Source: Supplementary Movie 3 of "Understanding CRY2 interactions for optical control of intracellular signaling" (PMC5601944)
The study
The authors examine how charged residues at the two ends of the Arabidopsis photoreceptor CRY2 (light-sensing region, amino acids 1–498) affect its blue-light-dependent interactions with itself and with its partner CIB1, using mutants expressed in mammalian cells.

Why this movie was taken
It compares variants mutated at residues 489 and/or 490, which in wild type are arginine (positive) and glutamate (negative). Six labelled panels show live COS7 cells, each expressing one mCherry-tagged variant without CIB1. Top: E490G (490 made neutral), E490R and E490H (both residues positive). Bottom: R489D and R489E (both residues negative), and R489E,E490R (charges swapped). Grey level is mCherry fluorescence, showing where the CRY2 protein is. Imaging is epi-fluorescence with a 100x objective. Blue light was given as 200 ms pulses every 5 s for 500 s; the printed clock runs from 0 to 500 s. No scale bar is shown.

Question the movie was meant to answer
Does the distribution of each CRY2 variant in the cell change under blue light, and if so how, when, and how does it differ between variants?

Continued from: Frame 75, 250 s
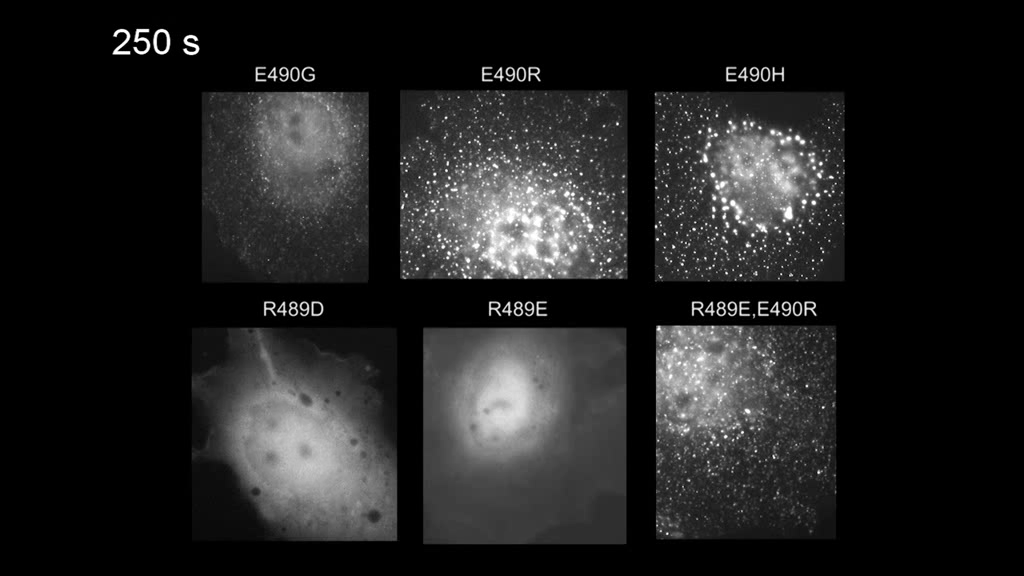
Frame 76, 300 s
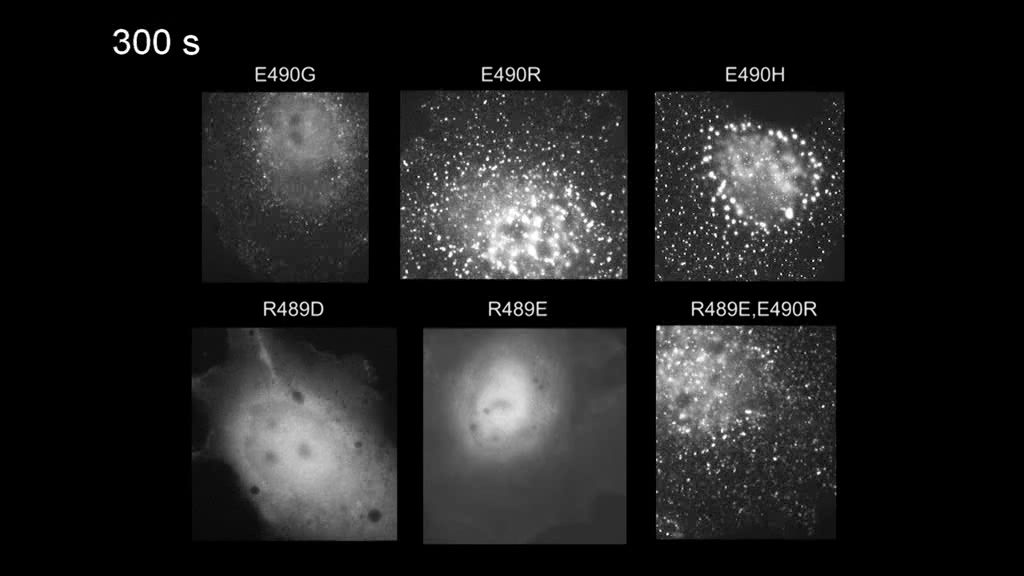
CRY2 E490H is now largely reorganising clusters it has already made, with a smaller further gain in clustered protein. In the ring around the nucleus, the elongated mass at the lower edge has become rounder and more compact, while foci on the opposite side have drawn into a short rod. Neighbouring clusters are probably touching and joining, although views 50 s apart cannot separate fusion from close packing. The small foci in the thin outer cytoplasm remain numerous and separate, perhaps because little free CRY2 remains there and clusters seldom meet.

E490R continues to coarsen: the number of foci hardly changes, but they are larger and brighter, and their share of the signal rises by about a fifth. Its assembly is therefore slowing but not finished. The charge-swapped foci grow faster, by more than a third, continuing their delayed response.

E490G specks are brighter and more numerous, with their share of the signal up by over half as the haze in the outer cytoplasm dims, so capture from the diffuse pool is the likelier main cause than bleaching alone. After about 60 pulses, R489D and R489E show no clear clusters, although R489D's vesicle-like voids continue to move.

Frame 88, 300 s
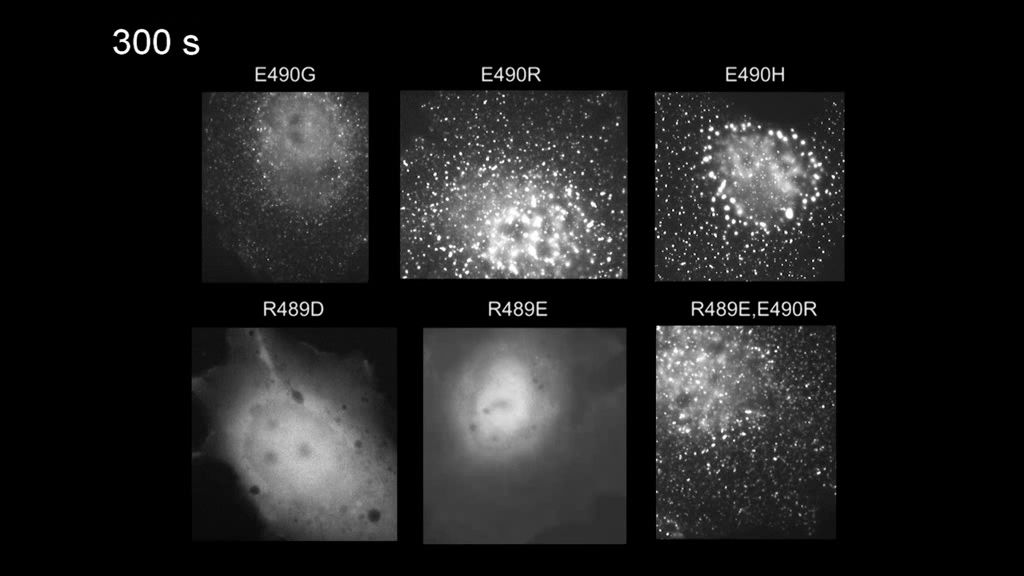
CRY2 did not redistribute further in any variant. The clock still reads 300 s, and the short rod and compact lower mass in the E490H ring, the E490R foci and the vesicle-like voids in R489D all keep their positions, so this is probably the same time point held on screen, not an end to regrouping.

The steady view does strengthen the case for E490G. Its specks now stand out as separate points around the nucleus and out toward the cell edge, so clustering is widespread in this cell's cytoplasm. Most of its nucleus stays hazy, with at most a few brighter patches beside the nucleoli. The clearer specks within this hold come without elapsed time, so they reflect rendering; the growth lies in the step from 250 s, since specks are brighter and more numerous now than in the equally clear view at that time.

R489D and R489E proteins remain diffuse, with any oligomers still too small to resolve.

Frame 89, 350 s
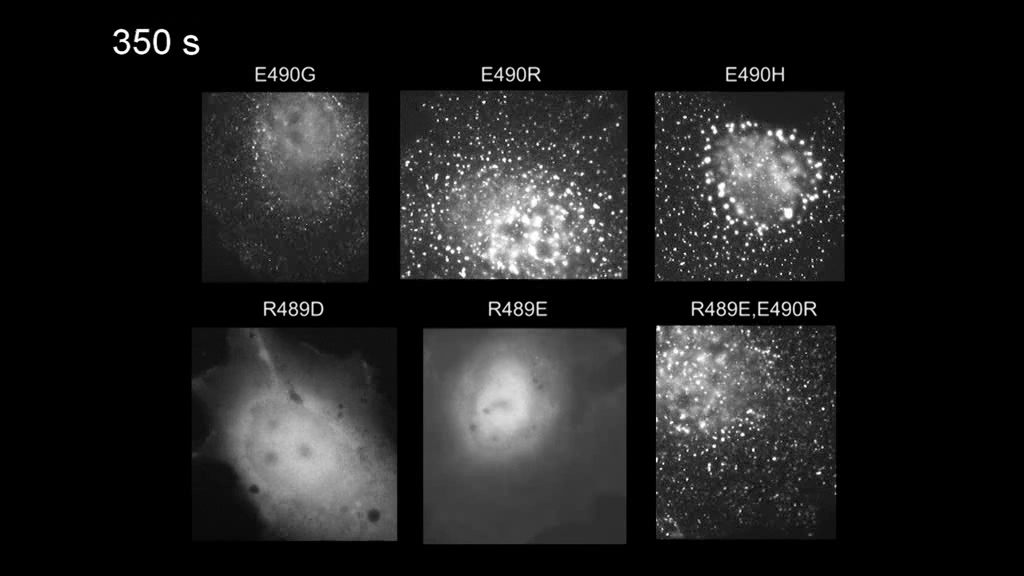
CRY2 E490H clusters keep regrouping around the nucleus with only a small gain in clustered protein. The short rod in the ring has become a thicker, more compact, two-lobed mass, so at least two clusters probably sit in contact. The remaining waist suggests close packing or slow fusion, not the rapid rounding of a fluid droplet. Foci are fewer than at 300 s but larger, so some have probably merged, while small foci in the outer cytoplasm have moved and mostly stay separate.

E490R coarsens similarly, with slightly fewer, larger foci. Its bright masses around a probable nucleolus hold their positions while the cytoplasmic foci shift, which supports clusters anchored inside the nucleus. The charge-swapped protein keeps growing its foci, so its delayed response is still under way.

E490G also continues: its foci are brighter and clearly more numerous than 50 s earlier, around the nucleus and outward, and bright patches now sit beside its nucleoli. After about 70 pulses, R489D and R489E still lack clear clusters; several vesicle-like voids in R489D have moved or changed shape, so that cell remains active.

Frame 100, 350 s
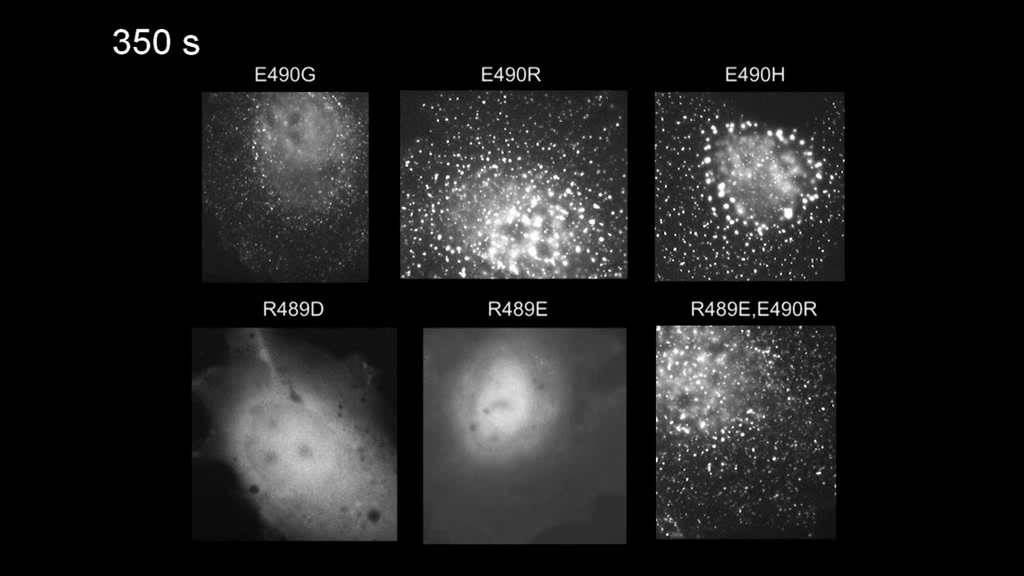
CRY2 did not redistribute further in any variant. The clock still reads 350 s, and the two-lobed mass in the E490H ring, the E490R foci and the larger vesicle-like voids in R489D all keep their positions, so this is probably the same time point held on screen, not an end to regrouping.

The protein around the small voids along the side of the R489D cell remains smooth, and R489E likewise has no foci, so negative charge at 489 still goes with unresolved or absent clusters.

E490G foci are distinct throughout the cytoplasm, and over its nucleus the haze includes bright patches beside the nucleoli, so some clustering may be nuclear. In another cell type, clusters of this same mutant gathered at nuclear speckles (PMC5482817), which would fit, although epi-fluorescence cannot exclude clusters above or below. The sharpening within this hold comes without elapsed time, so it shows no growth by itself.

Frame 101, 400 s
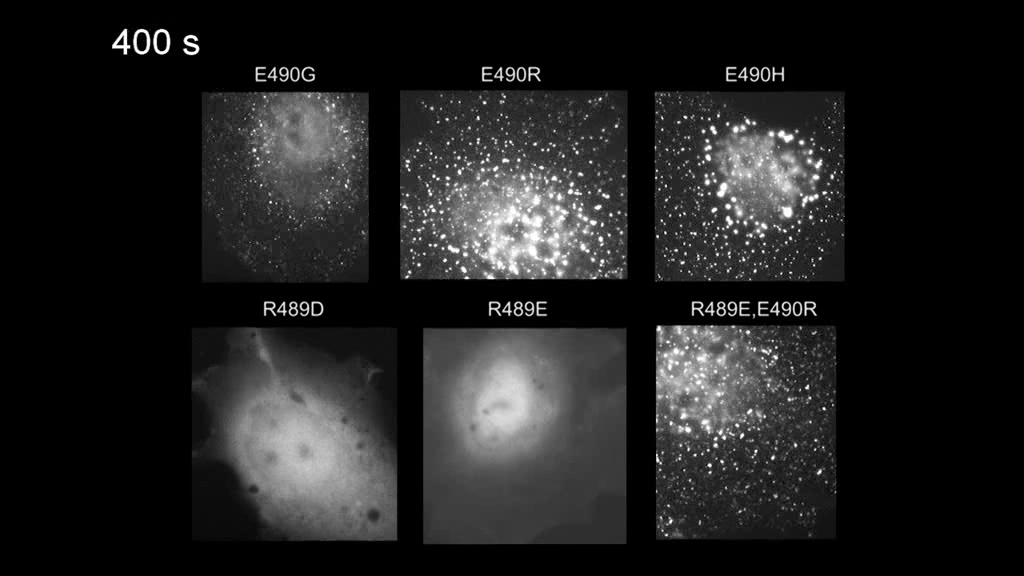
CRY2 E490H clusters now mostly move and pack together, with little sign of new assembly. The two-lobed mass beside the nucleus has tilted but keeps its waist after another 50 s, which favours firm, slowly fusing clusters over droplets that round up quickly. On the far side of the ring, neighbouring foci have drawn into a larger elongated mass, probably by touching. The small peripheral foci stay separate and only slightly larger.

E490R keeps its bright masses around the probable nucleolus, while its cytoplasmic foci shift and still coarsen slowly, becoming a little fewer and larger. The charge-swapped foci also continue to gain signal, so neither variant has reached a plateau under this pulse rate.

E490G is now the fastest to change in proportion: its foci are brighter and more numerous in the cytoplasm, strongest around the nucleus, as its haze fades. Its response is late but still accelerating in absolute terms. After about 80 pulses, R489D and R489E still show no clear clusters, while small vesicle-like voids along R489D's side have rearranged.

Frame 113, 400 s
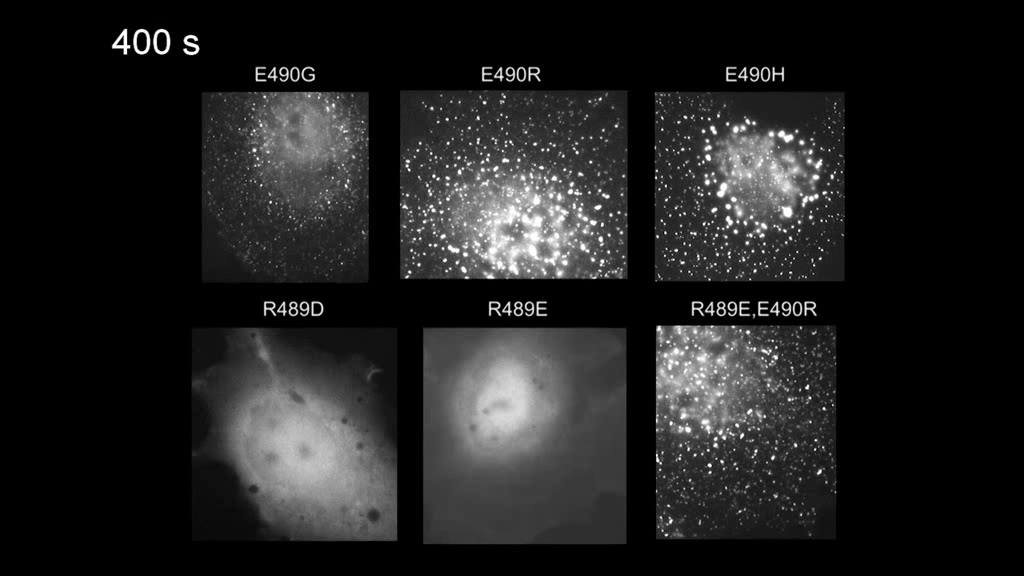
CRY2 did not redistribute further in any variant. The clock still reads 400 s, and the tilted two-lobed mass in the E490H ring, the E490R foci and the vesicle-like voids in R489D all keep their positions, so this is probably the same time point held on screen and cannot test whether assembly has reached a plateau.

E490G foci are crisp through the cytoplasm and densest around the nucleus, where the haze still holds bright patches beside the nucleoli, so its clustering is mainly but perhaps not only cytoplasmic.

In E490R, small foci lie within a dark gap that is probably a nucleolus. If nucleoli exclude CRY2, those foci may lie above or below the nucleus, so depth overlap is real here. The large bright masses beside the gap differ, however: they have kept their places across successive time points while cytoplasmic foci moved, so they are more likely anchored in the nucleus. R489D and R489E still show no clear clusters.

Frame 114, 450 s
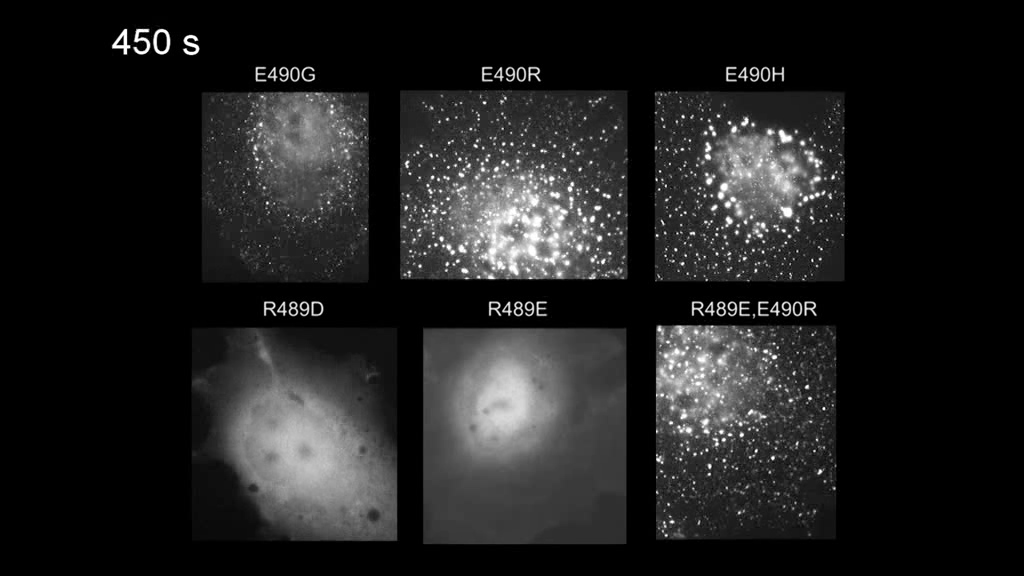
CRY2 clusters are still moving and making or losing contact after about 90 pulses, while the later responders keep assembling. In E490H, which gains little, the two lobes beside the nucleus look more distinct than at 400 s. They were therefore probably two clusters pressed together, so my earlier suggestion of slow fusion is weakened. On the far side of the ring, neighbouring foci have packed into a thicker mass, while peripheral foci have moved but stay small and separate.

E490R foci shift locally with a small further gain, and several beside the nucleus now form a short row. They might lie along a cytoskeletal track, but chance alignment is equally possible in a single view. The charge-swapped foci rearrange and continue to brighten, so this variant is not at a plateau.

E490G foci are again brighter, with their share of the signal up by about a third since 400 s, consistent with continued capture of the diffuse pool. R489D and R489E still show no clear clusters, although small vesicle-like voids in R489D move.

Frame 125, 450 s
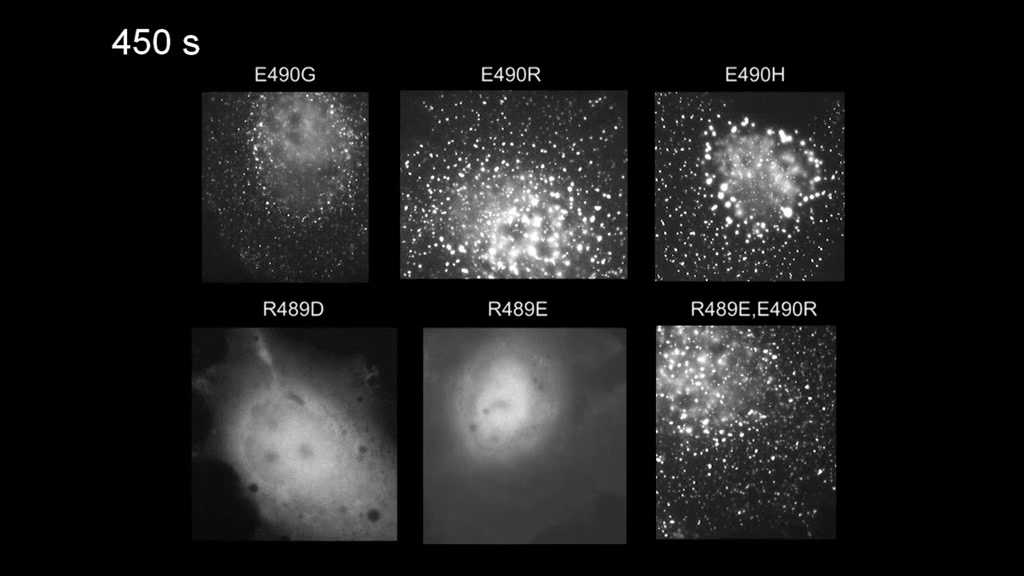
CRY2 did not redistribute further in any variant. The clock still reads 450 s, and the separate lobes in the E490H ring, the short row of E490R foci beside the nucleus and the charge-swapped foci all keep their positions, so this is probably the same time point held on screen and not arrested cluster movement. The persistence of the E490R row therefore cannot show whether those clusters are held on a cytoskeletal track.

CRY2 around the small vesicle-like voids along the side of the R489D cell stays smooth, and R489E likewise has no foci, so negative charge at 489 with glutamate kept at 490 still goes with absent or unresolved clusters. E490G's foci are crisp and now include bright ones closely ringing the nucleus, while the nuclear haze keeps its patches beside the nucleoli.

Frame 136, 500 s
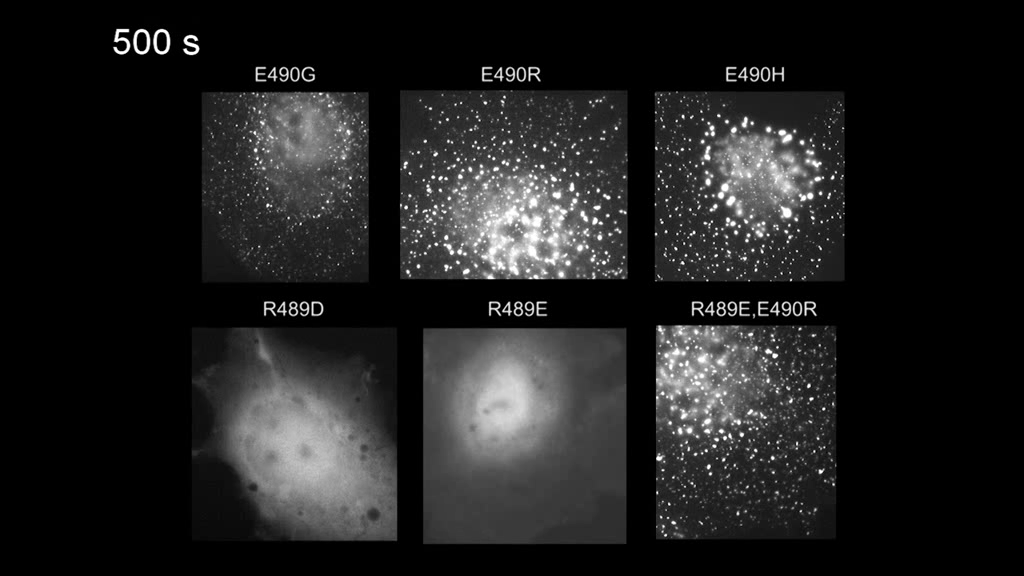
CRY2 is still assembling in the late responders at about 100 pulses, while E490H clusters mainly change contacts. In E490H, the thick mass on the far side of the ring has loosened into a flatter elongated focus with a separate neighbour, and the lobes on the opposite side remain distinct. Some of the masses I earlier read as probable merging were therefore more likely temporary packing, or overlap in depth. Only E490H looks close to a plateau: E490R gains slightly, and the charge-swapped and E490G foci are again brighter, each with over a tenth more of the signal than 50 s before.

R489D and R489E still show no clear clusters, while R489D's side voids rearrange and its thin process changes shape, so that cell remains active. Their total signal has fallen by only about 5% and 2% since 0 s, so bleaching probably explains little of the haze lost elsewhere if the exposures match.

In these cells, then, positive charge at 490 goes with strong clustering, E490H leading E490R after the first 50 s; glutamate at 489 delays arginine's effect, and negative charge at both positions goes with no clear clusters. Losing arginine 489 itself could contribute, and with one cell shown per variant, expression differences could affect the ranking, especially E490G's late response.

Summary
Blue light activates CRY2 through its flavin; in earlier work, active CRY2 also binds other CRY2 molecules. Without expressed CIB1, the mCherry foci here mainly report self-association. All six variants start diffuse at 0 s. E490R turns patchy by 50 s, mainly over the nucleus; E490H fills with foci by 100 s, and E490R does so by 150 s. The charge-swapped protein has fine specks at 100 s and distinct foci around 200 s. E490G has a few specks at 50 s, faint widespread ones by 200 s and clear cytoplasmic foci by 300–350 s. As haze gives way to foci, the diffuse pool is probably captured; bleaching seems minor, since the unclustered R489D and R489E cells lose only about 5% and 2% of their signal.

Only E490H approaches a plateau. From 250 to 500 s the share of signal in resolved foci rises about six-fold in E490G (0.6 to 3.8%) and more than doubles in the charge-swapped cell (4.3 to 10.3%). E490R rises from 6.0 to 9.7% and E490H from 9.7 to 12.9%, with fewer, larger clusters, so coarsening continued, probably by merging or by exchange of molecules. The brightest clusters saturate the display, so their growth is underestimated. R489D and R489E form no population of clusters; R489D gains one speck at 50 s, which then fades.

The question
Yes: distribution changes in four variants, from diffuse to punctate. E490R changes first (50 s), but E490H is first to cluster throughout (100 s), then E490R (150 s), the charge-swapped protein (200 s) and E490G (clearly by 350 s); R489D and R489E stay essentially diffuse to 500 s. Positive charge at 490 goes with faster clustering, and glutamate at 489 slows arginine's effect.

The movie clearly shows whether and when each displayed cell responds (0, 100, 250 and 500 s), but only partly answers how the variants rank. There is one cell per variant, expression is uncontrolled, and there is no wild-type panel or dark control. In the paper's Supplementary Movie 2, wild-type CRY2 also stays diffuse under the same pulse schedule, so R489D and R489E cannot be shown here to cluster less than wild type; their oligomers could be unresolved. A second E490G cell there is also slow, so the lag repeats. Low expression remains possible, because CRY2 clustering speed depends on concentration (PMC5482817).

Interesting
E490H clusters are large around the nucleus and small at the periphery (250–500 s), carrying about four times as much signal each at the end. Thicker cytoplasm may supply more protein, or transport may gather clusters there. I am confident of the pattern but not the cause. Confocal tracking with and without nocodazole would test microtubule transport.

E490R's bright masses around probable nucleoli appear by 50 s and stay in place to 500 s while cytoplasmic clusters move. E490H shows soft fixed patches over its nucleus, and E490G gains patches beside nucleoli by about 350 s. These may be clusters anchored in the nucleus: in HeLa cells, E490G clusters gather at nuclear speckles (PMC5482817). My confidence is moderate for E490R and low for the others, because epi-fluorescence mixes depths. Confocal imaging with a speckle marker such as SC35, and variants carrying nuclear import or export signals, would test this.

E490G's first clear specks lie at a void near the nucleus (50–100 s), which is indistinct by 250 s. A vesicle surface could seed clusters, or thin cytoplasm there could simply make them visible. This is speculative. Membrane markers or dextran loading, with fast confocal imaging in many cells, would show whether clusters repeatedly begin at vesicles.

